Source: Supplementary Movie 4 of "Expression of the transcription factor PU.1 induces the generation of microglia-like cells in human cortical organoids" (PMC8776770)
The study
The authors grow cortical organoids from human embryonic stem cells, mixing 10% of cells carrying a doxycycline-inducible cassette for the myeloid transcription factor PU.1 linked to eGFP (line BC61, made from HES3) with 90% parental cells. They then examine the identity and behaviour of the PU.1-expressing cells, including in the presence of amyloid-β (Aβ).

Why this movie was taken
It is part of the live functional tests of the GFP+ cells. Organoids were given 1 µM fluorescent Aβ1-42 oligomers (HiLyte-555) for 30 min, then imaged live in x, y, z and time. Left panel: green, GFP+ cells (labelled "Microglia"); red, Aβ oligomers. Right panel: greyscale, unlabelled, apparently the Aβ channel alone. The white arrow marks the same position in both panels; it is not explained. The clock (h:min:s) runs from 0:00:00 to 0:41:18; the frame interval is not stated. Scale bar 10 µm.

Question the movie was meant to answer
Do the GFP+ cells respond to the Aβ oligomers around them, and if so, how and over what time?

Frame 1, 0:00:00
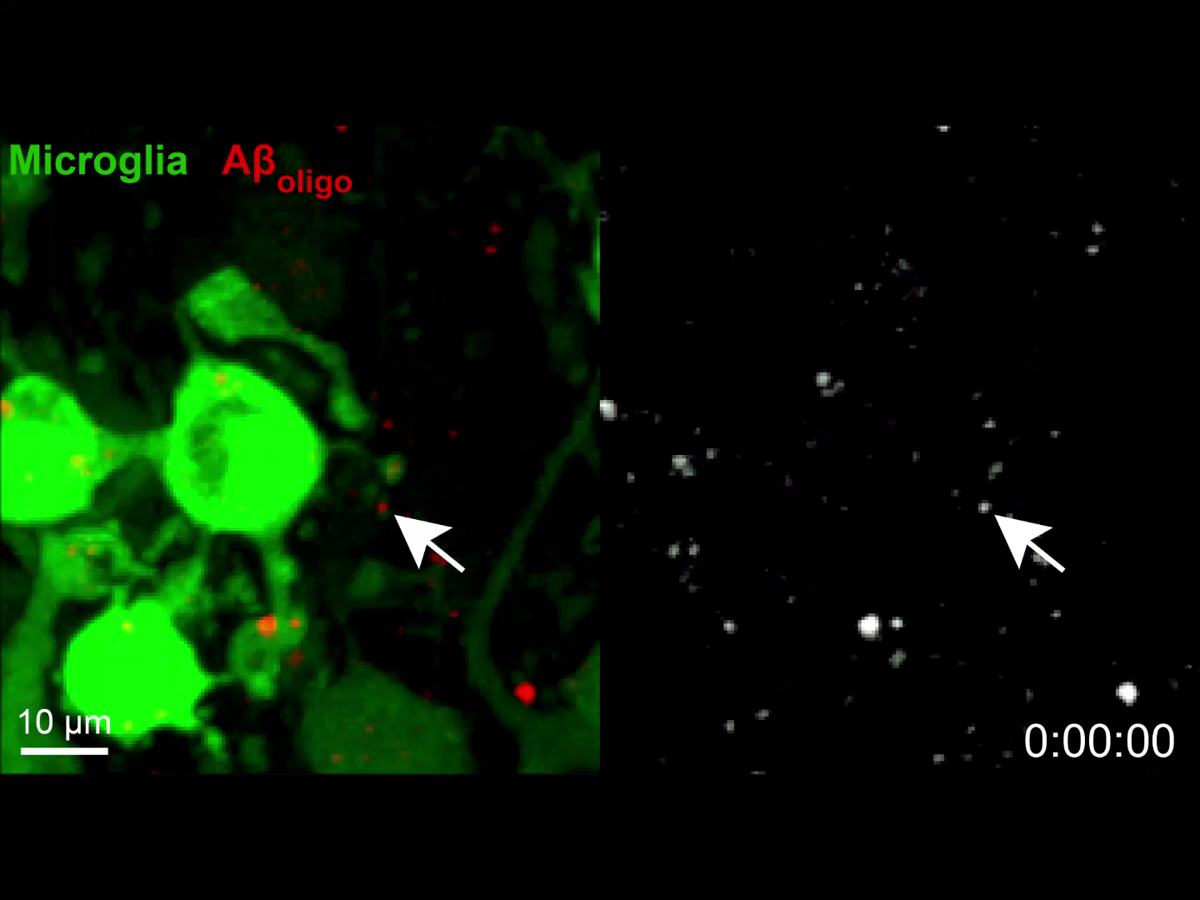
PU.1, the transcription factor that drives myeloid fate, has been switched on in a minority of cells in this human cortical organoid, and eGFP reports which cells carry it. Brain microglia survey their surroundings with motile, actin-driven processes. They bind Aβ oligomers through receptors such as TREM2 [PMC5870375], with CD36 also promoting uptake [PMC5593901], then send cargo to lysosomes. The experiment asks whether these induced cells do the same, so the label "Microglia" is still a claim to be tested by behaviour.

Three GFP-bright cells sit close together with rounded bodies, the central one about 18 µm across, and extend short processes, some ending in broad or ring-like expansions. Aβ appears as discrete puncta, so each is probably a cluster of many oligomers. Several overlap cell bodies and processes, including a bright cluster at the central cell's upper pole and a large punctum on a ring-like expansion below it. Binding or uptake may therefore have begun during the 30 min exposure, although overlap alone cannot separate internalised Aβ from Aβ on the surface or at another depth.

The central cell already seems to reach toward the arrowed punctum, which lies about 8 µm from its body. A curved GFP+ process and a very faint, sheet-like area leave its flank and end near a brighter tip that carries Aβ of its own. A second, fainter GFP+ knob lies between tip and punctum, about 2 µm from the punctum. Tip and knob may belong to this cell, but the connection is not continuous at full brightness.

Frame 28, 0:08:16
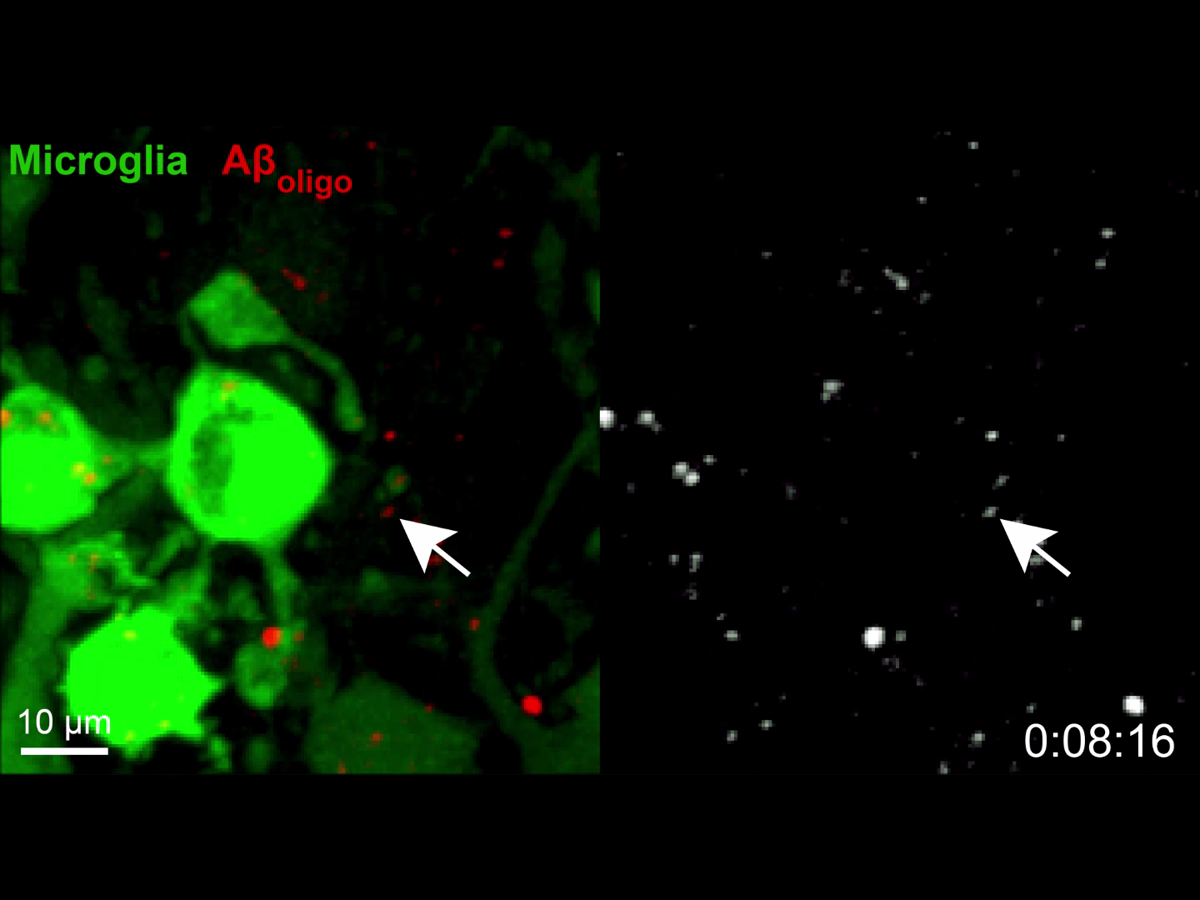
The GFP+ cells make no clear advance toward the arrowed Aβ over these eight minutes. That punctum and the GFP+ tip beside it largely shift with the surrounding tissue, and their separation falls only from about 4.5 to 3.9 µm. The tip dims rather than extending, but GFP also fades in a neighbouring weakly expressing cell, so the dimming need not mean withdrawal. The faint knob stays near the punctum. No directed reach is visible yet.

The clearest change is in the left cell. A second Aβ punctum becomes distinct near its upper edge and roughly doubles in signal from 0:02:45 to 0:08:16, inside a pocket where GFP is weaker. The signal near its junction with the central cell resolves into two puncta by 0:05:30. Vesicle movement or merging after earlier uptake could explain this, and a GFP-poor pocket would fit a vacuole, but focal change could too.

The lower cell becomes more jagged, as expected if its actin cortex is remodelling. Its thin link to the ring-like expansion dims but does not break. The large punctum stays at the expansion's edge but overlaps GFP less, weakening the case that it was already engulfed; general GFP fading contributes to that loss.

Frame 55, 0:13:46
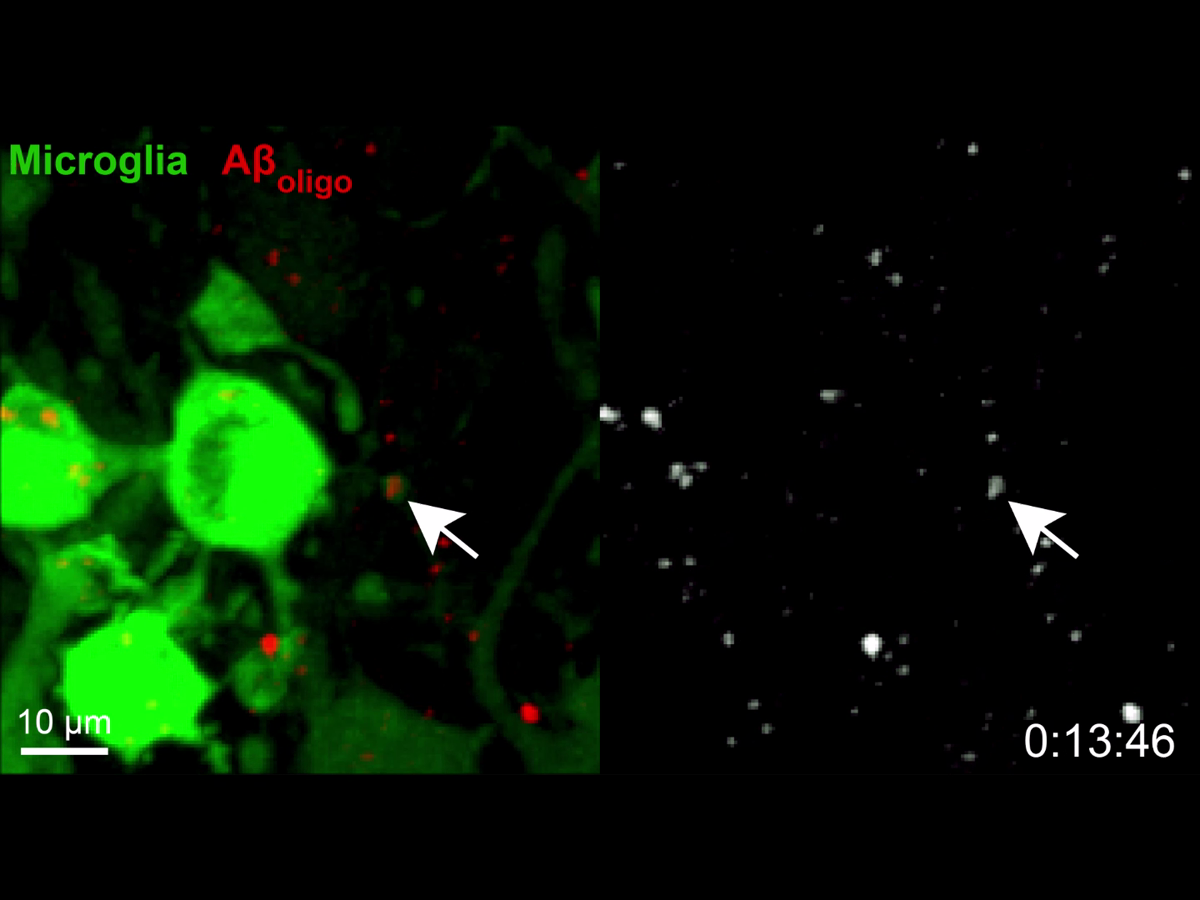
The GFP+ tip and the arrowed Aβ punctum now come together, the first event here that looks like capture. About 3.9 µm apart at 0:08:16, they are about 3 µm apart at 0:11:01. By 0:13:46 a single, larger Aβ spot lies within a faint GFP rim. Most of the closing happens in the last three minutes, roughly 1 µm/min. The punctum does most of the moving, against the slight drift of nearby landmarks, so drift no longer explains its path.

The fainter GFP+ knob next to the punctum meets the tip at 0:11:01 and is no longer separate at 0:13:46. Two parts of one process folding together around the Aβ would explain this, and would join the punctum to Aβ the tip already carried. The rim suggests a cup or vesicle, though not proof of closure, and focal change could hide one punctum. The faint sheet between tip and central cell persists, but its continuity is uncertain.

In the left cell, the Aβ spot near the upper edge nearly doubles in signal, looks elongated at 0:11:01 and is one round spot by 0:13:46, possibly by vesicle fusion. In the central cell, by contrast, the Aβ cluster at the upper pole loses about a third of its signal while the large punctum by the ring-like expansion hardly changes. Breakdown, dispersal or a shift out of focus could each cause that.

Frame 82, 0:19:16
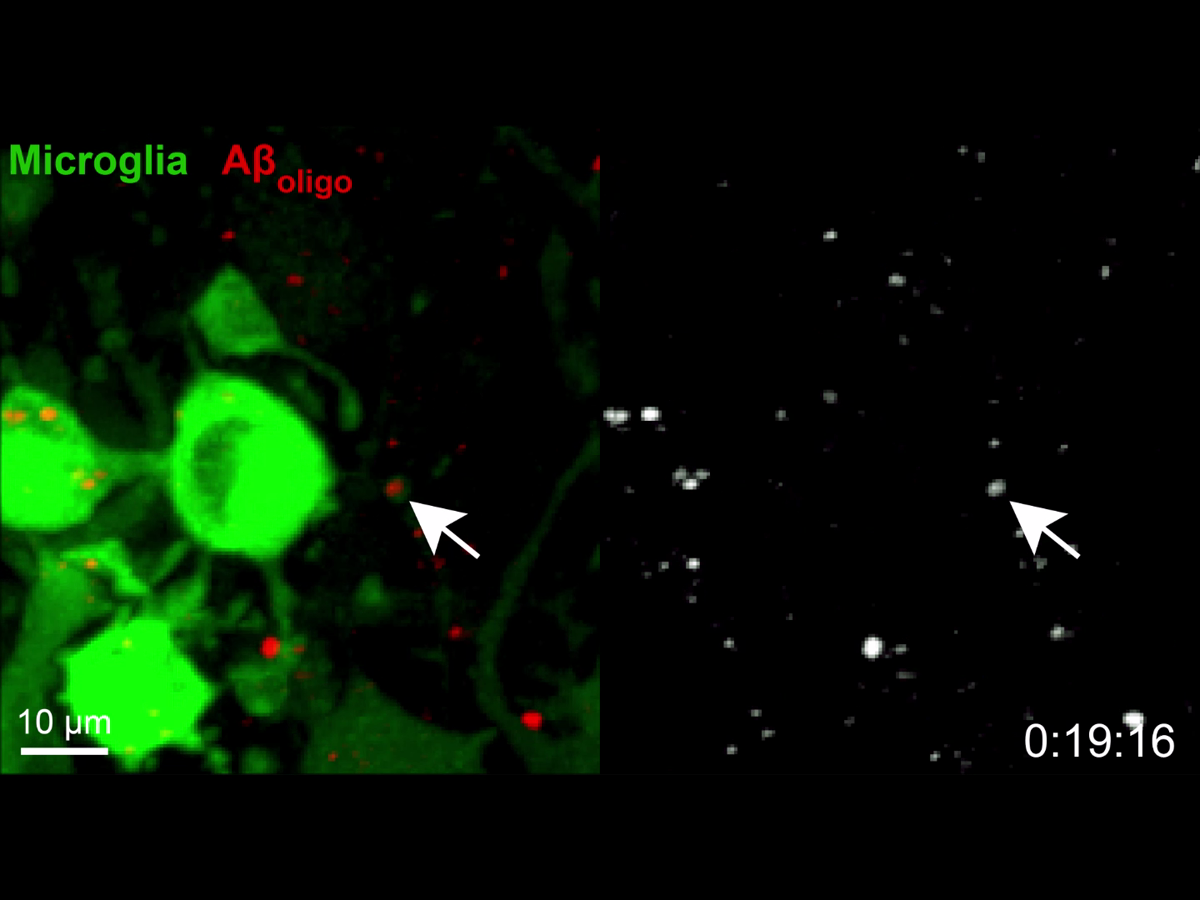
The captured Aβ now stays with the GFP+ structure that holds it, which strengthens the case for a stable hold over a chance crossing. The spot goes from elongated to more compact by 0:16:31, stays inside its faint GFP rim through 0:19:16, and shows no net approach to the cell. Clusters packing together inside a closing cup or early vesicle could explain the rounding, though sealing itself is not resolved.

Delivery to the soma has not begun: the spot remains about 8 µm from the central cell. The faint GFP sheet that has lain between them from the start still spans most of that gap, so the structure is probably the cell's process tip, but a detached fragment or a neighbour's process remains possible. In macrophages, filopodia can hold bacteria for many minutes without moving them [PMC3791455], so a hold of this length has precedent.

The central cell's older Aβ cluster at its upper pole loses about half its signal, while the left cell keeps its clusters and the large punctum beside the ring-like expansion is unchanged. General bleaching therefore does not explain the loss; local breakdown, dispersal or movement out of focus might. The large punctum stays at the expansion's margin, so not every contact leads to visible engulfment.

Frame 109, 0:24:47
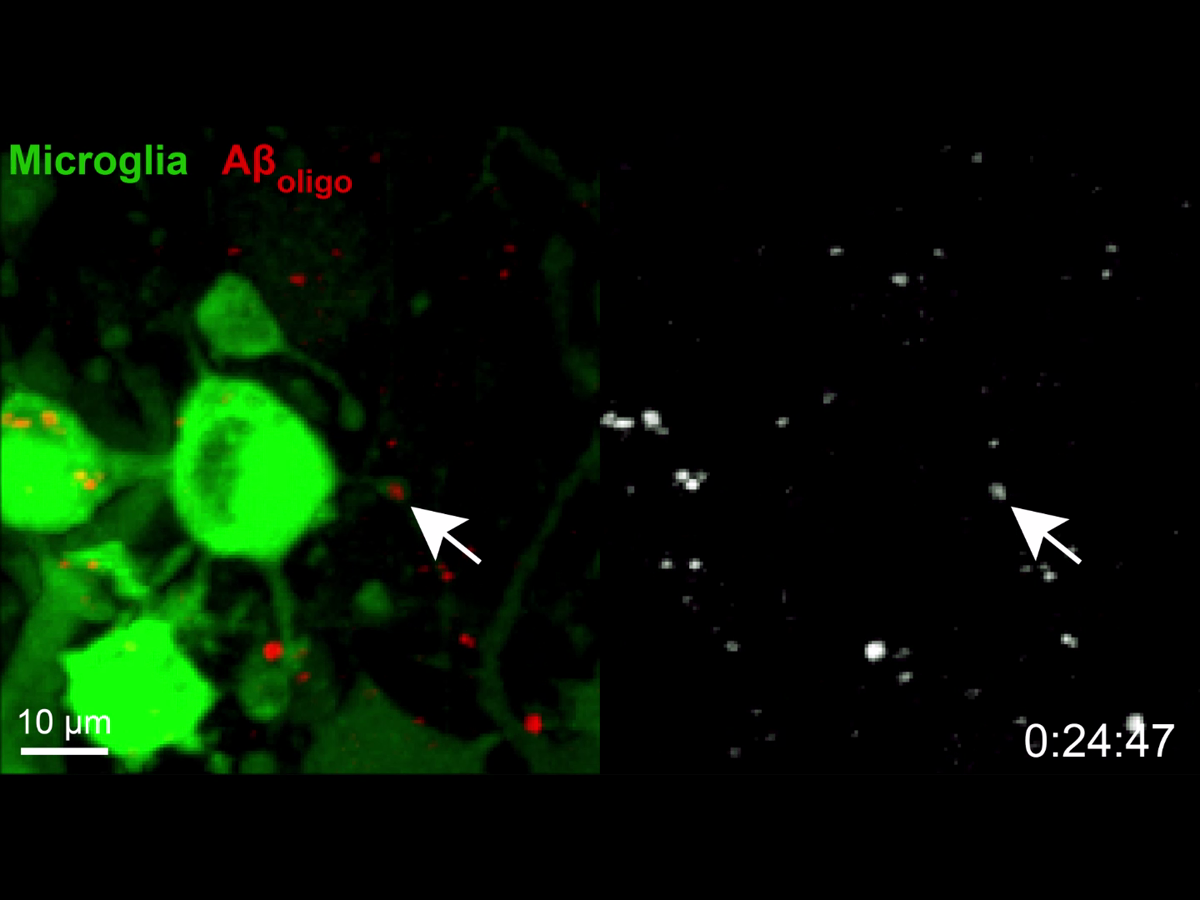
The GFP+ structure keeps hold of its Aβ without yet hauling it in. The arrowed spot makes no sustained progress and stays nearly 8 µm from the central cell. The strand between them is somewhat clearer at 0:24:47 than at 0:19:16, running from the cell's edge to the faint GFP rim around the Aβ, even though GFP is fading generally. This strengthens the idea that the central cell holds the cargo at a process tip, though continuity is still near the detection limit.

The spot dims and flattens at 0:22:02, then becomes more compact and brighter again. My earlier reading of its rounding as packing inside a closing cup is therefore weakened; tumbling cargo, a flexing tip or focal change would also fit.

The left cell retains both Aβ groups, whose spots rearrange slightly within the same regions, consistent with vesicles jostling locally, and their fluorescence shows no clear loss. The older cluster at the central cell's upper pole stays weak, at about a fifth of its starting signal, so Aβ signal is not kept equally everywhere; whether that is degradation or focus cannot be told. The large punctum beside the ring-like expansion just drifts, still without visible engulfment.

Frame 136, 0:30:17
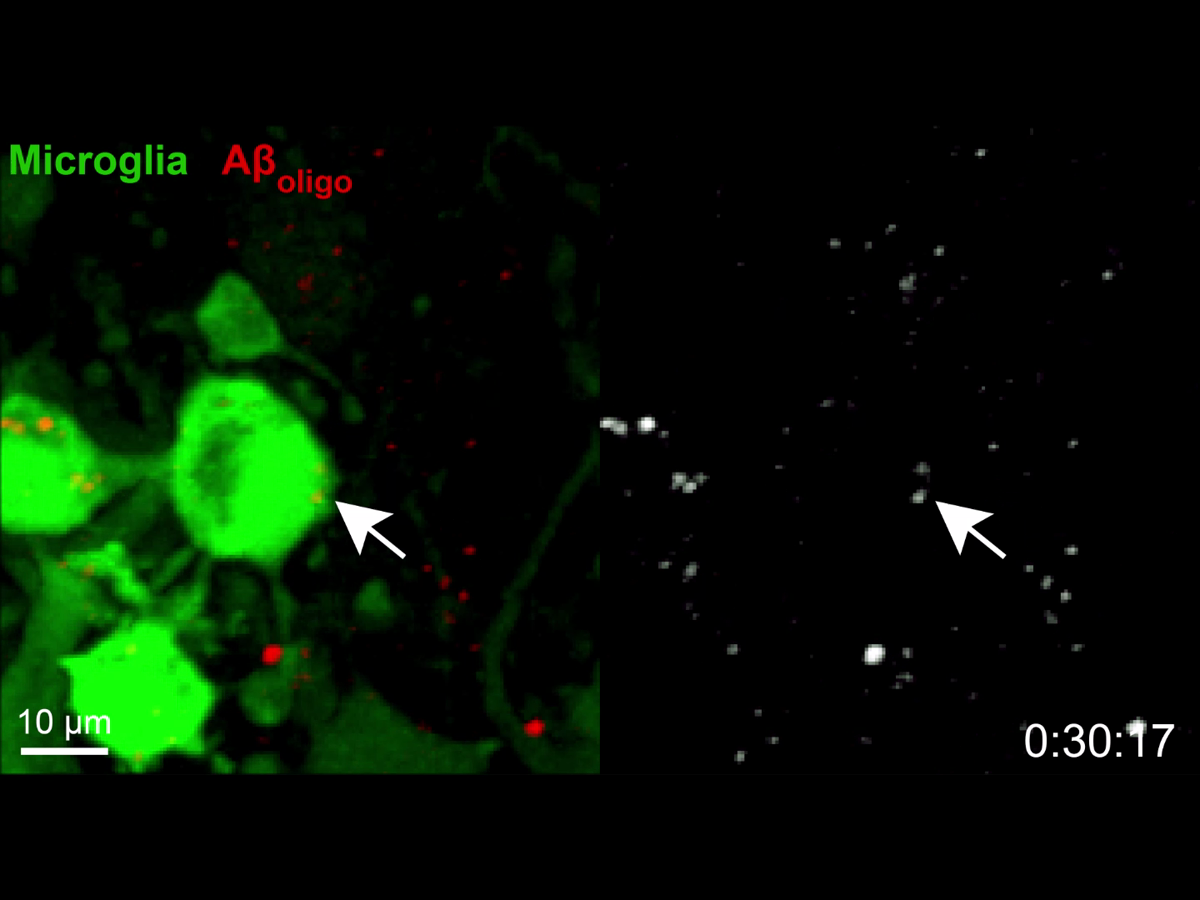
The central cell now hauls its captured Aβ home, answering what the previous stall left open. The arrowed cargo travels about 4 µm toward the soma by 0:27:32 and roughly 5 µm more by 0:30:17, an average near 1.7 µm/min, while the soma's edge and the nearby small punctum scarcely move. The GFP rim travels with it, the bridge to the soma becomes clearer as the gap shortens, and no tip remains outside afterwards. This strongly supports the structure being the cell's own process. Retraction by actin flow and myosin is probable, but the thin sheet beside the strand allows another route: macrophages move bacteria held by filopodia only once a lamellipodium reaches them, at about 1.6 µm/min [PMC3791455]. Steady dynein transport would be much faster, though pauses between frames could hide it.

The cargo elongates on the way and ends as two spots about 3 µm apart, overlapping the soma's margin, with total Aβ signal unchanged. Two clusters gathered at the tip, the tip's own and the arrowed one, would explain this if they never fused; one vesicle dividing is possible. Whether they are internalised or on the surface is still unresolved.

The older Aβ cluster at the cell's upper pole is almost gone by 0:30:17. The large punctum near the ring-like expansion stays put, so the transport is local.

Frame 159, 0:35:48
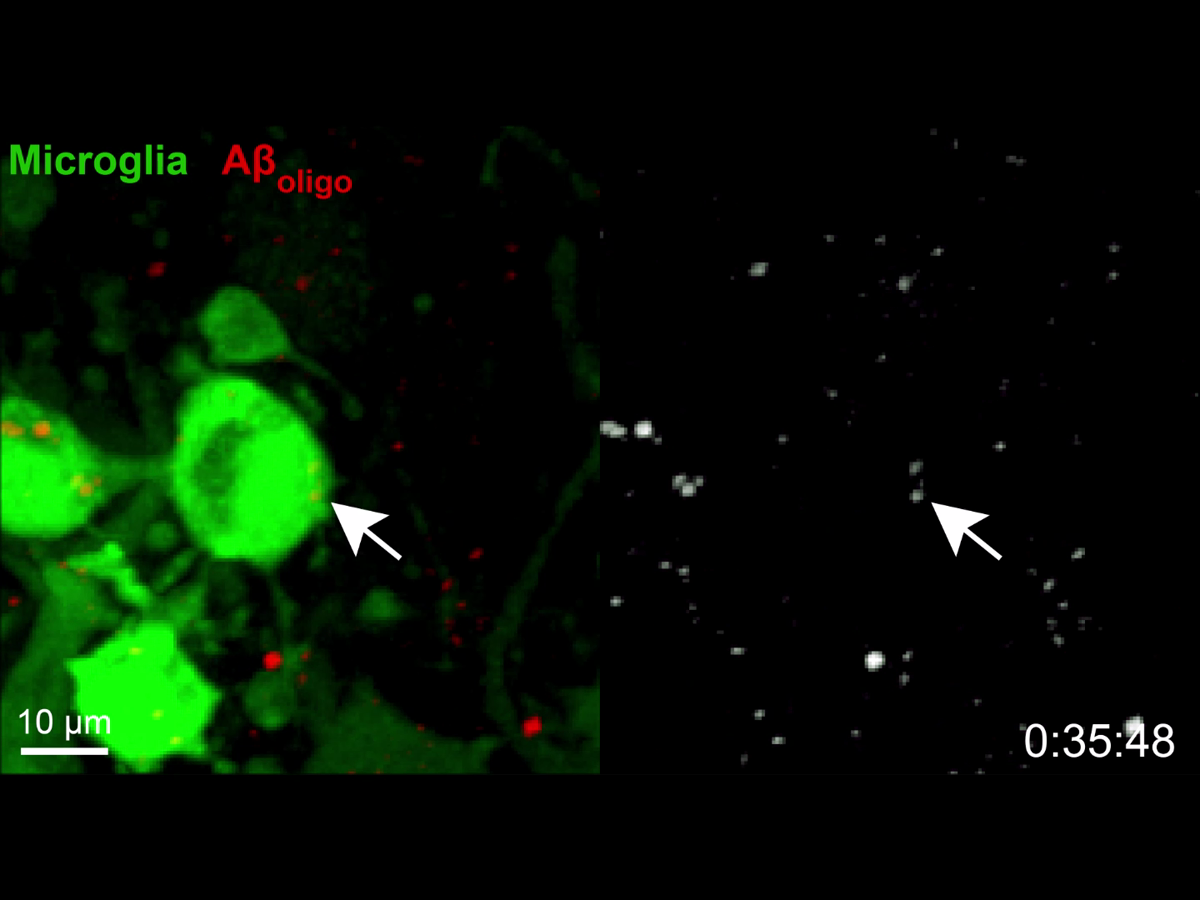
Transport stops once the Aβ reaches the central cell's body. After moving at about 1.7 µm/min, the two spots now shift under 1 µm in over five minutes, scarcely more than the cell margin itself. This favours process retraction as the motor, because pulling ends when the process is absorbed; microtubule transport toward perinuclear lysosomes, expected later for internalised cargo, is not yet apparent.

The spots stay about 3 µm apart and change mainly in relative brightness, with their combined signal nearly constant, so they show no fusion, further splitting or clear breakdown. GFP now surrounds both within the cell's edge, and they remain with the soma while many free puncta come and go. Uptake is therefore more likely, although cargo bound above or below the cell could look the same. The left cell also retains its Aβ clusters, without clear loss of signal.

The central cell begins to protrude elsewhere: at 0:35:48 a GFP+ lobe about 3 µm across appears beside its upper pole, under the small upper cell, where little GFP was visible at 0:33:03. A lamellipodium or bleb would explain this, though a structure rising into focus could too. It points away from the delivered Aβ, so it need not be a response to that cargo.

